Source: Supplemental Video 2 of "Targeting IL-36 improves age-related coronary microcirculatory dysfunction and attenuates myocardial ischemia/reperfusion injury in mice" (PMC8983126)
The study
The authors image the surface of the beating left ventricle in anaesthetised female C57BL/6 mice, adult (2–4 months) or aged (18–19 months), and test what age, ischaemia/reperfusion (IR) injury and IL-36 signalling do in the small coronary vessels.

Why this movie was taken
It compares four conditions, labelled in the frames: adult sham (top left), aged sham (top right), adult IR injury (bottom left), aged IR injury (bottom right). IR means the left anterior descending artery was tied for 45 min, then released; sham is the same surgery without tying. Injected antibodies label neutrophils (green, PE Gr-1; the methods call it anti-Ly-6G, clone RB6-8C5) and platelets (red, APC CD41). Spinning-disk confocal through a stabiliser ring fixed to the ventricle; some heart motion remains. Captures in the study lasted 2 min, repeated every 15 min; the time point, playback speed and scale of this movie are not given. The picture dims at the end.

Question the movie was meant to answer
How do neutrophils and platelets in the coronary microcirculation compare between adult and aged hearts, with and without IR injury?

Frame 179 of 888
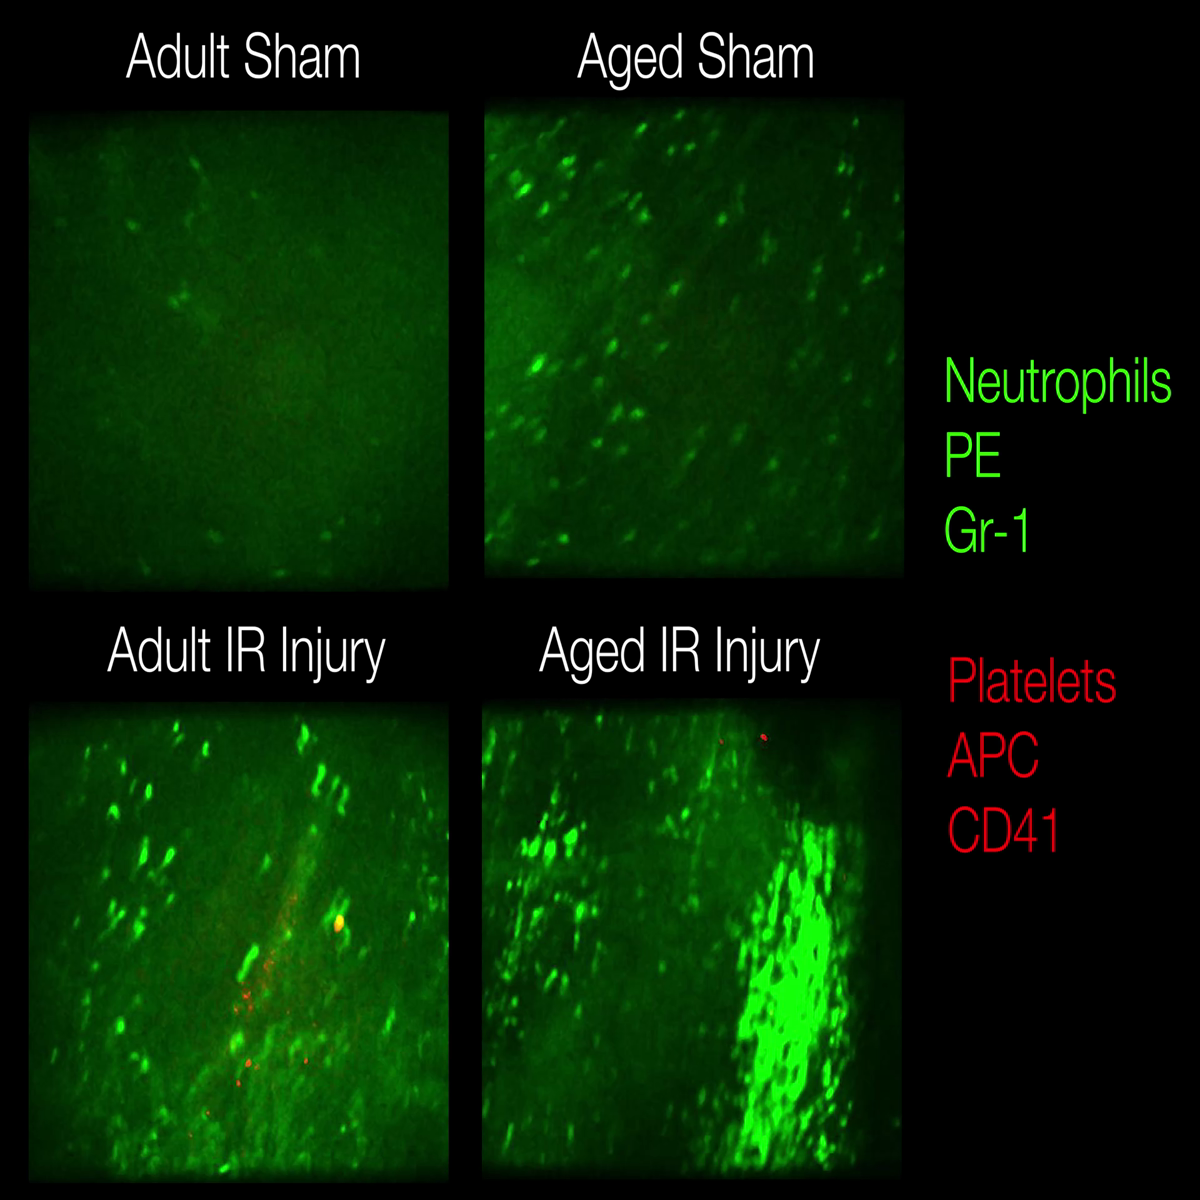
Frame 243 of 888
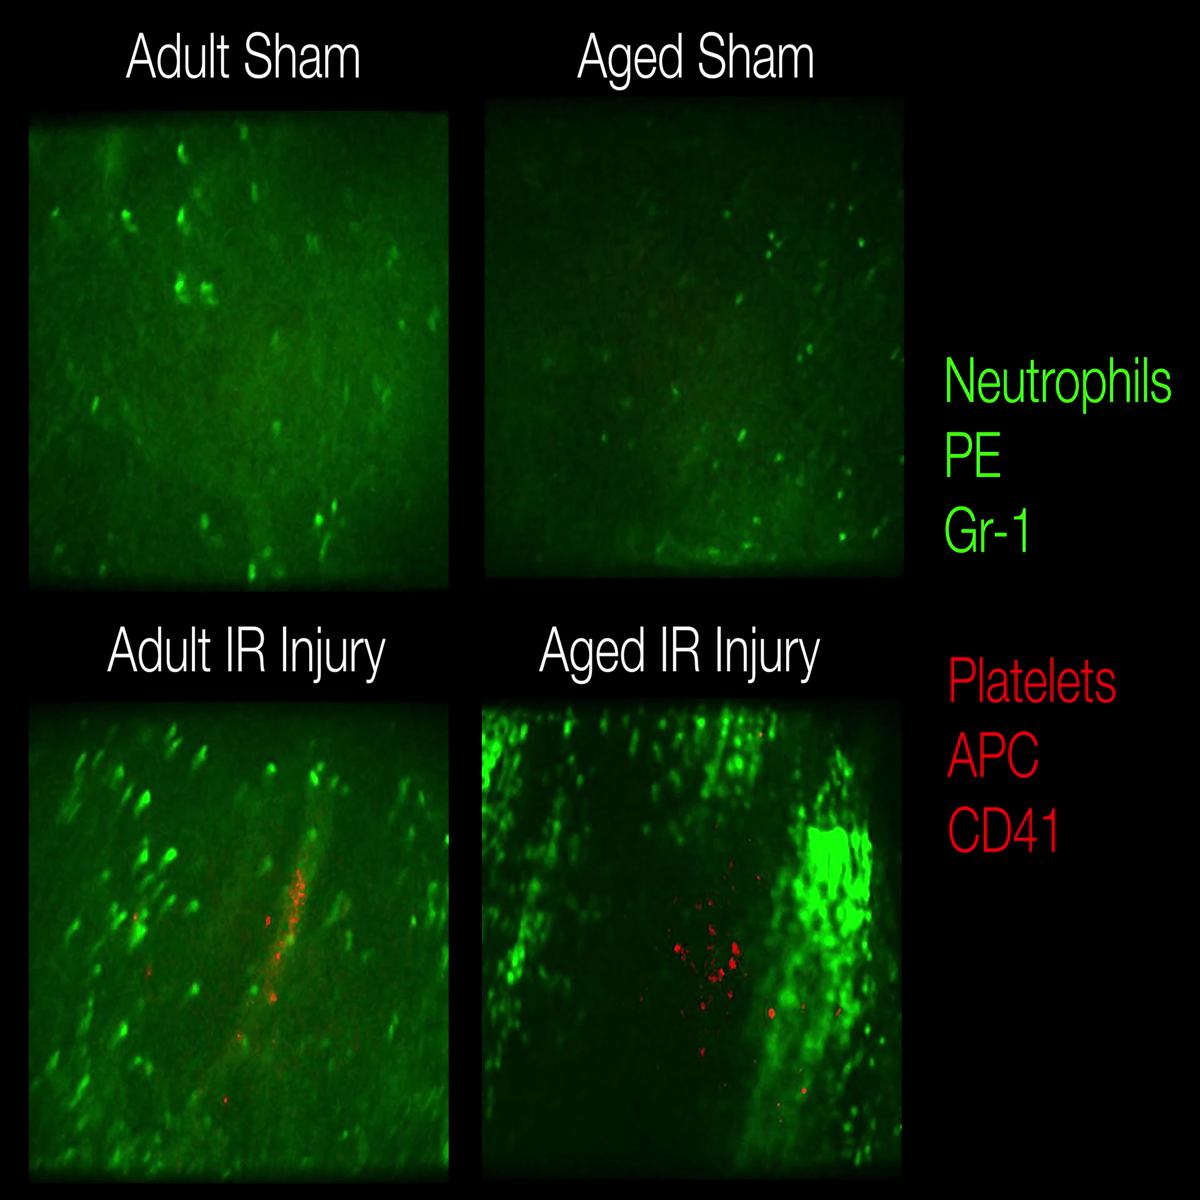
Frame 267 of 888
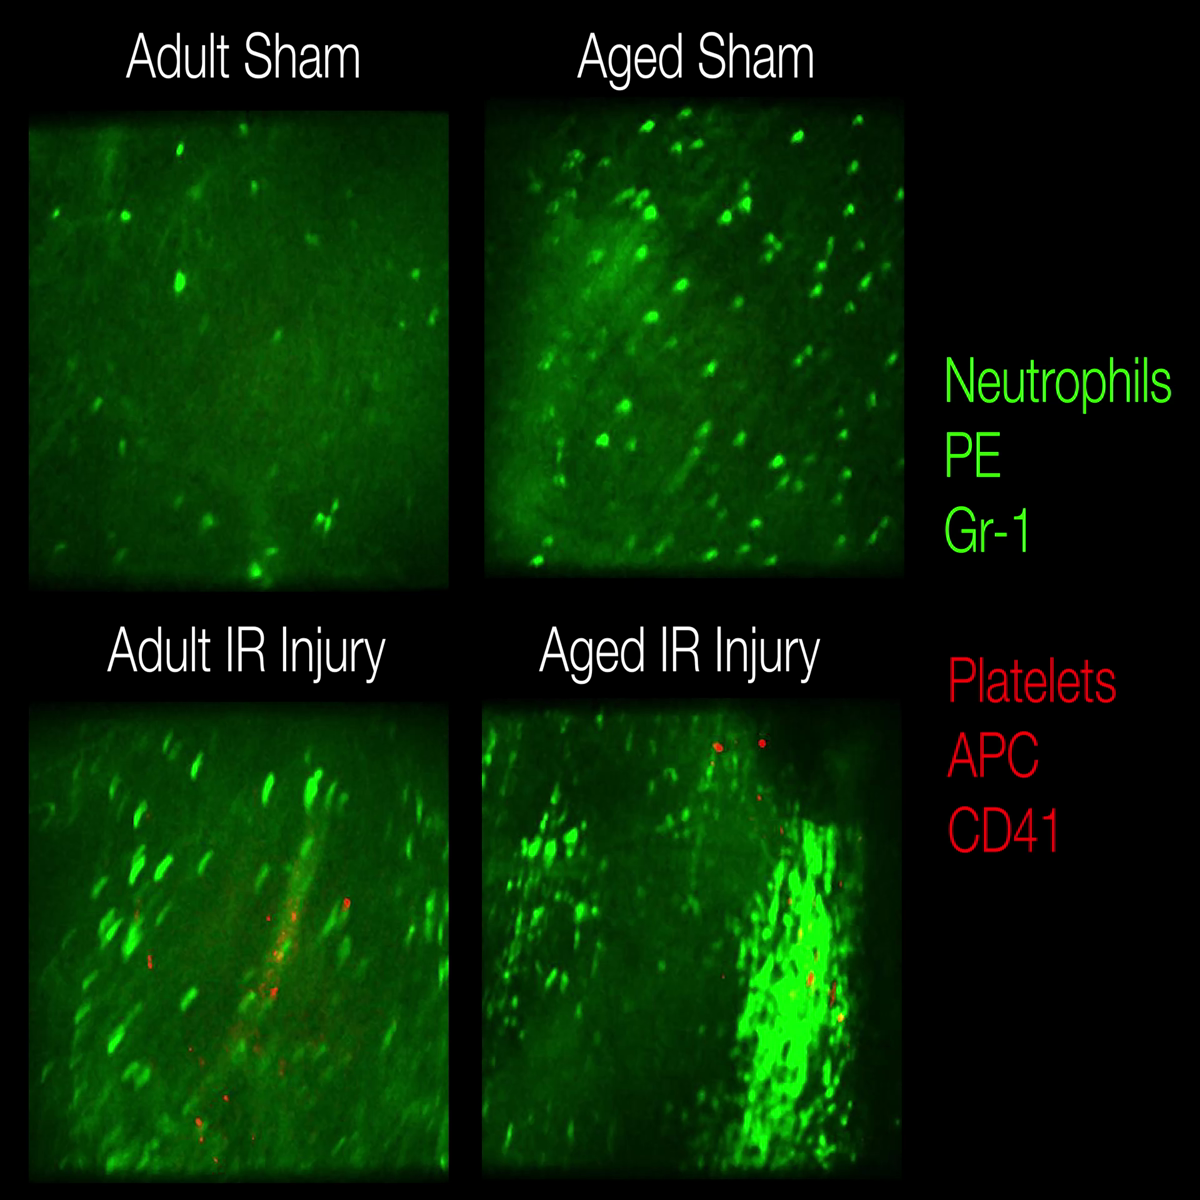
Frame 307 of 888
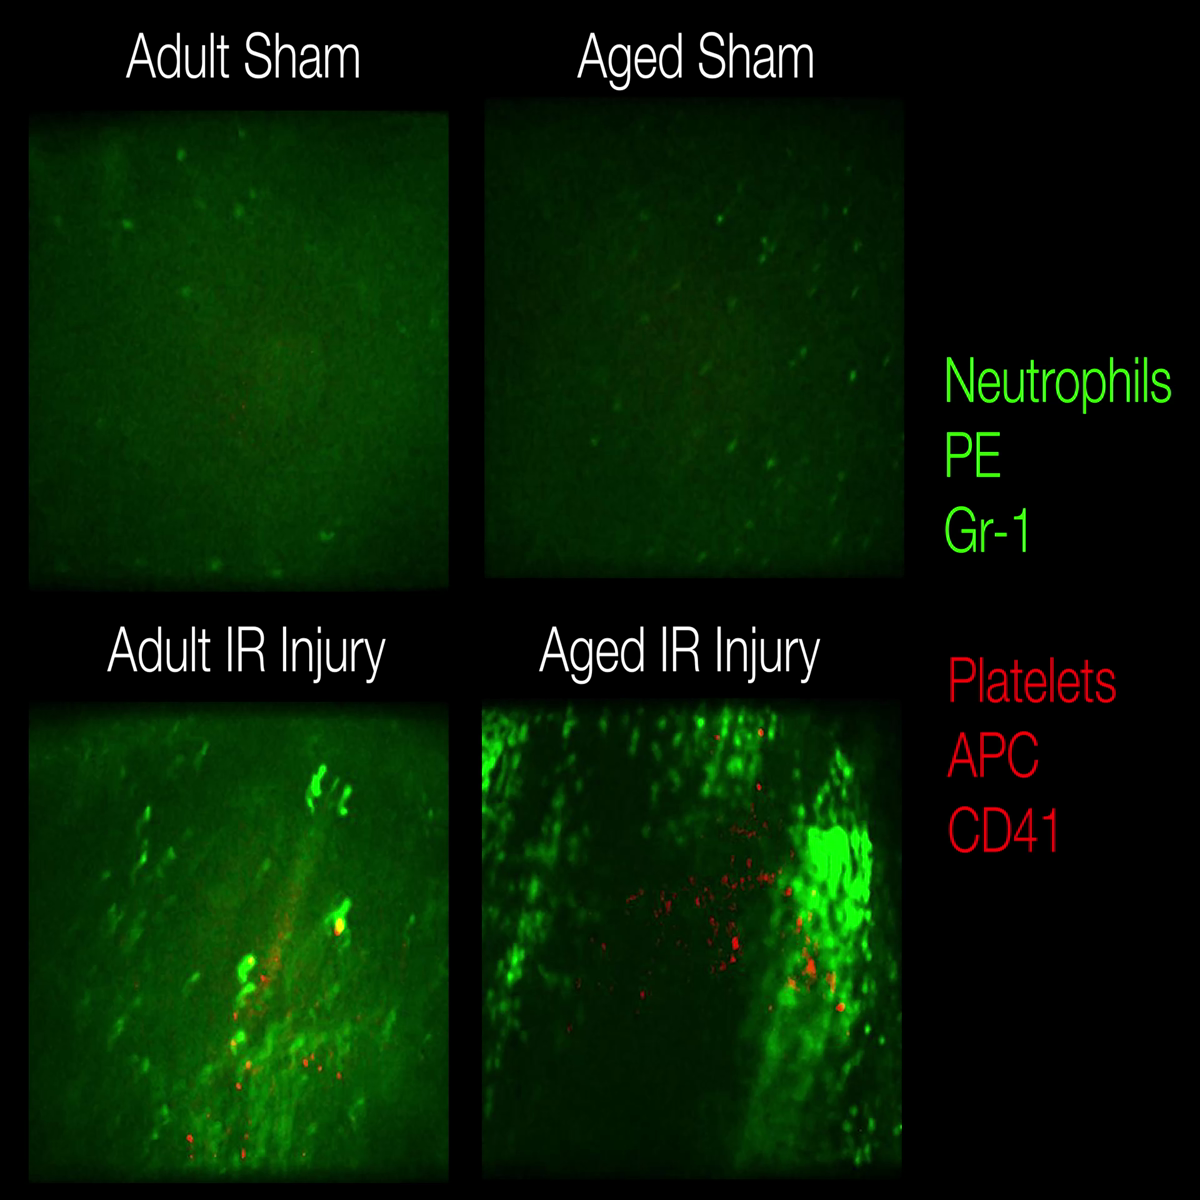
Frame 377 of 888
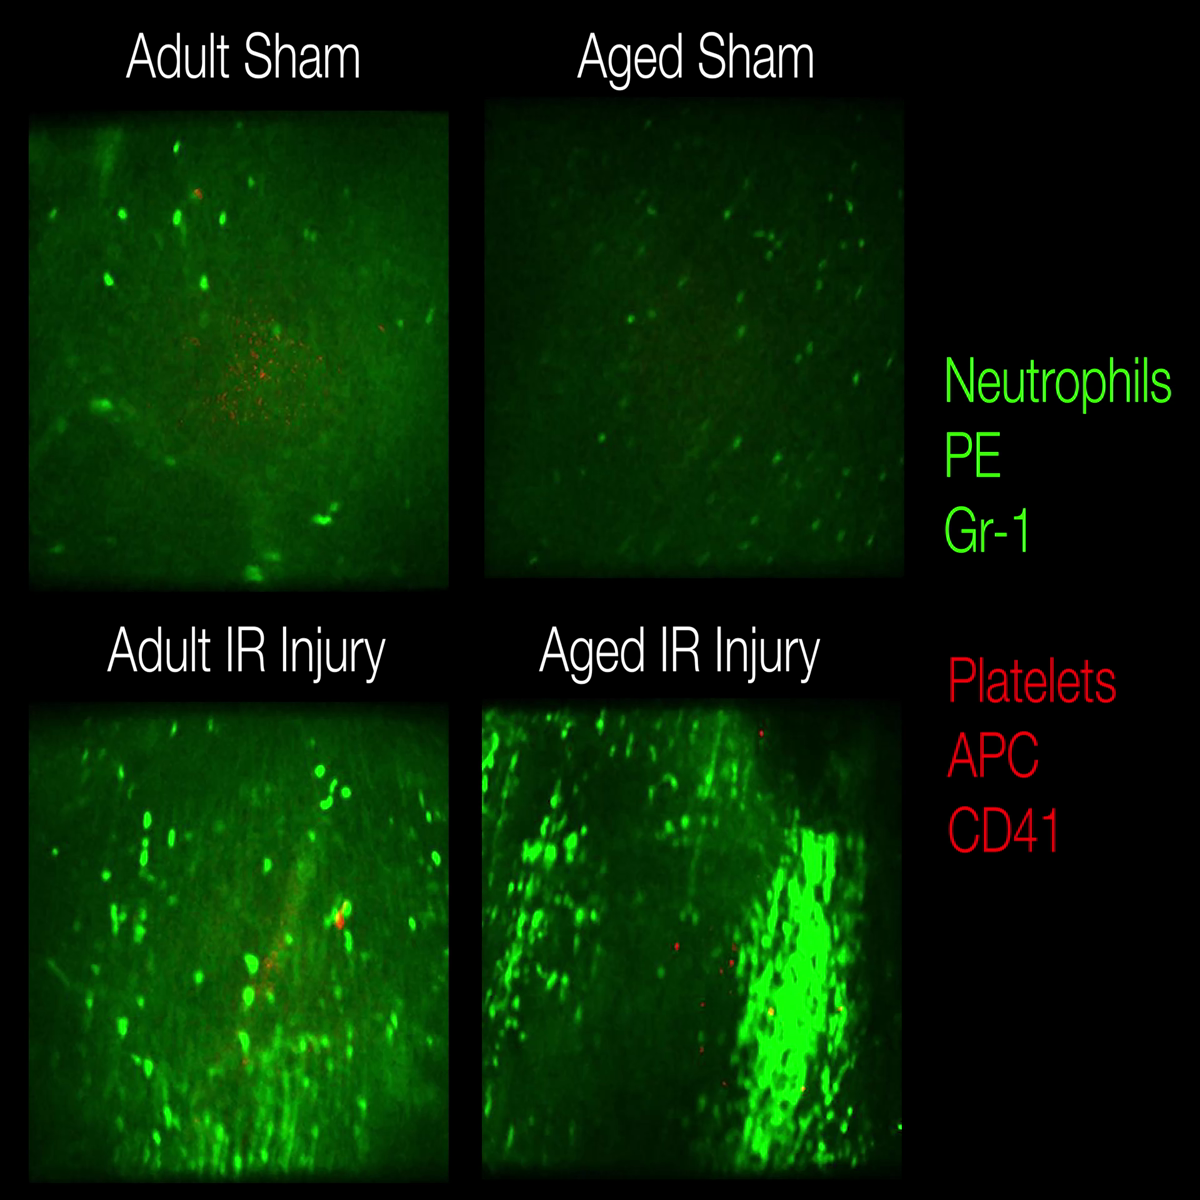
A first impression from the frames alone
Aged IR neutrophils form a sharply bounded band next to nearly empty tissue, a different pattern from adult IR as well as a larger number. Seen: in the aged IR field Gr-1-positive cells pack into one persistent band, in columns with narrow unlabelled gaps. The neighbouring tissue is almost free of neutrophils, and a looser group lies across it. Adult IR neutrophils are dispersed over most of their field. Both patterns return to the same sites through all the heart motion. Known: reperfused myocardium can be perfused unevenly. Inference: age may turn dispersed capillary lodging into territorial packing, with neutrophils filling the branches still reached by blood while neighbouring branches receive few. The empty strip could instead be unperfused, intact or at a different depth. Counts from such a patchy field depend strongly on where the lens is placed.

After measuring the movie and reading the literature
Neutrophil band in old heart: probably a vessel
In one filmed old mouse heart after restored blood flow, white blood cells really do crowd into one bright band beside nearly empty tissue, but the paper already reads such bands as blood vessels outlined by stuck cells, and similar bands and clumps appear in young hearts too.

Two things cannot be tested here and limit everything else: there is no vessel or plasma label, and there is one field per condition. So the identity of the band, the state of the empty strip and any effect of age remain inference.

The pattern itself is real. In the single aged reperfused field, neutrophils crowd into a band about a quarter of the field wide, beside a strip with few of them. The band is denser in 271 of 271 frames and more than three times denser in 270. The same structure returns through the movie, still matching its early pattern at 0.78 near the end. The adult reperfused field is more even: its densest and sparsest windows differ 3.2-fold, against 13.7-fold in the aged field. This measure favours the first reader's description, while the Gini index hardly separates the two (0.37 and 0.39).

The proposed meaning, that age turns scattered lodging into territorial packing, is not supported. The simplest reading is a medium-sized vessel outlined by adherent neutrophils, as the Figure 6 legend says. The authors also state the age contrast, assuming postcapillary venules and noting none in adult injured hearts. Their own images qualify this. All three adult panels given IL-36 without ischaemia are as concentrated as the three aged ones, and more so than PBS controls. The adult injured heart given the IL-36 antagonist has a band in Figure 6A. In the outer ex vivo layer, one clump holds 65% of green pixels in adult injured tissue and 21% in aged injured tissue, in the same order at four thresholds. These are chosen examples, one per group; they show banding can occur in adults, not how often.

Some evidence goes against the vessel reading. The band contains columns of elongated cells that would suit packed capillaries, it is wide for a venule, and its straight top edge moves with the tissue and is unexplained.

The strip stays sparse in every phase of heart motion sampled, but the depth range is unknown and imaging reaches only about 50-60 um. It could be unperfused: the paper shows such areas beside well-filled vessels at both ages. Yet the nearest earlier paper, PMC6803816, found that they matched platelet clots rather than neutrophils, so few neutrophils should not be read as no flow.

What remains is a caution: summed intensity from one field depends on whether such a band lies under the lens.

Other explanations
(1) Age changes scattered capillary lodging into territorial packing (first reader): about 5%. The needed test, several animals with a clustering index and tiled fields, cannot be run from one field per condition. FOR: in this pair of fields the contrast is strong, 13.7-fold against 3.2-fold and 67% against 43%. AGAINST: Gini 0.39 against 0.37; all 3 adult IL-36 panels are as concentrated (0.49-0.56) as the 3 aged ones (0.49-0.58); in Video 3 outer layer the largest object holds 65% of green pixels in adult IR and 21% in aged IR, with adult higher in 75 of 75 sampled frames at thresholds 60, 90 and 130 and 70 of 75 at 40 (these frames are views of one rotating sample per group, not 75 samples); the adult IRI + IL-36Ra images in Figure 6A show a band.
(2) Densely filled capillaries in perfused muscle beside an unperfused strip, not age-specific: about 20%, can coexist with a vessel. FOR: band texture; black FITC-BSA areas after IR. AGAINST: no perfusion label; PMC6803816 found unperfused areas did not match neutrophil adhesion.
(3) The strip's cells lie at another depth: possible partial cause, about 25%. Uncalibrated; in vivo imaging reaches only about 50-60 um. FOR: strip haze varies two-fold with motion and spots rise with it (Spearman 0.90). AGAINST: strip maximum 6.4 stays below band minimum 13.9.
(4) Optical or compression artefact for the whole band: under 5%; it moves with tissue and persists, though saturation exaggerates its solidity.
Percentages for (2) and (3) overlap with the main reading, so they do not add to 100.

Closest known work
PMC8983126 (source, opened): same band, same vessel reading, same adult/aged contrast. What is left beyond it: only a measure of patchiness in this one field, and the note that its own adult images also show bands.
PMC6803816 (opened): nearest other paper, same laboratory and method; patchy unperfused areas beside perfused medium vessels after IR, which did NOT match neutrophil adhesion (diffuse) but matched platelet microthrombi. Age not tested.
PMC10518412 (opened): clusters within larger vessels in some injured female mice; not an age study.
PMC12158858 (opened): neutrophil clusters and patchy perfusion in hyperglycaemic IR hearts; says arteries and veins are hard to tell apart here.
PMC10895051 (opened): lower reperfusion flow in aged IR hearts by laser speckle; no cell-scale pattern.
PMC5705208 (search abstract only): capillary blockage and halved perfused volume after coronary reperfusion in rat; no age or neutrophil banding in the abstract.

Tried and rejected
Fixed camera or mask edge as the cause of the straight top: rejected, it moves with the tissue; cause open. Looping or noise as the source of persistence: not supported, similarity falls gradually. Heart motion as a rough depth scan of the strip: stayed sparse, but uncalibrated. Threshold choice as the cause of the adult IR clump ex vivo: rejected, same order at four thresholds. Variance/mean as proof of an age pattern: discounted, it rises with cell number. The strip as unperfused: untestable; platelet signal occurs in it (6 red px per 10,000 against 72 in the band), but platelet signal fades toward panel edges in several panels, so it is not a flow measure. Two searches on coronary veins and no-reflow gave no closer result.

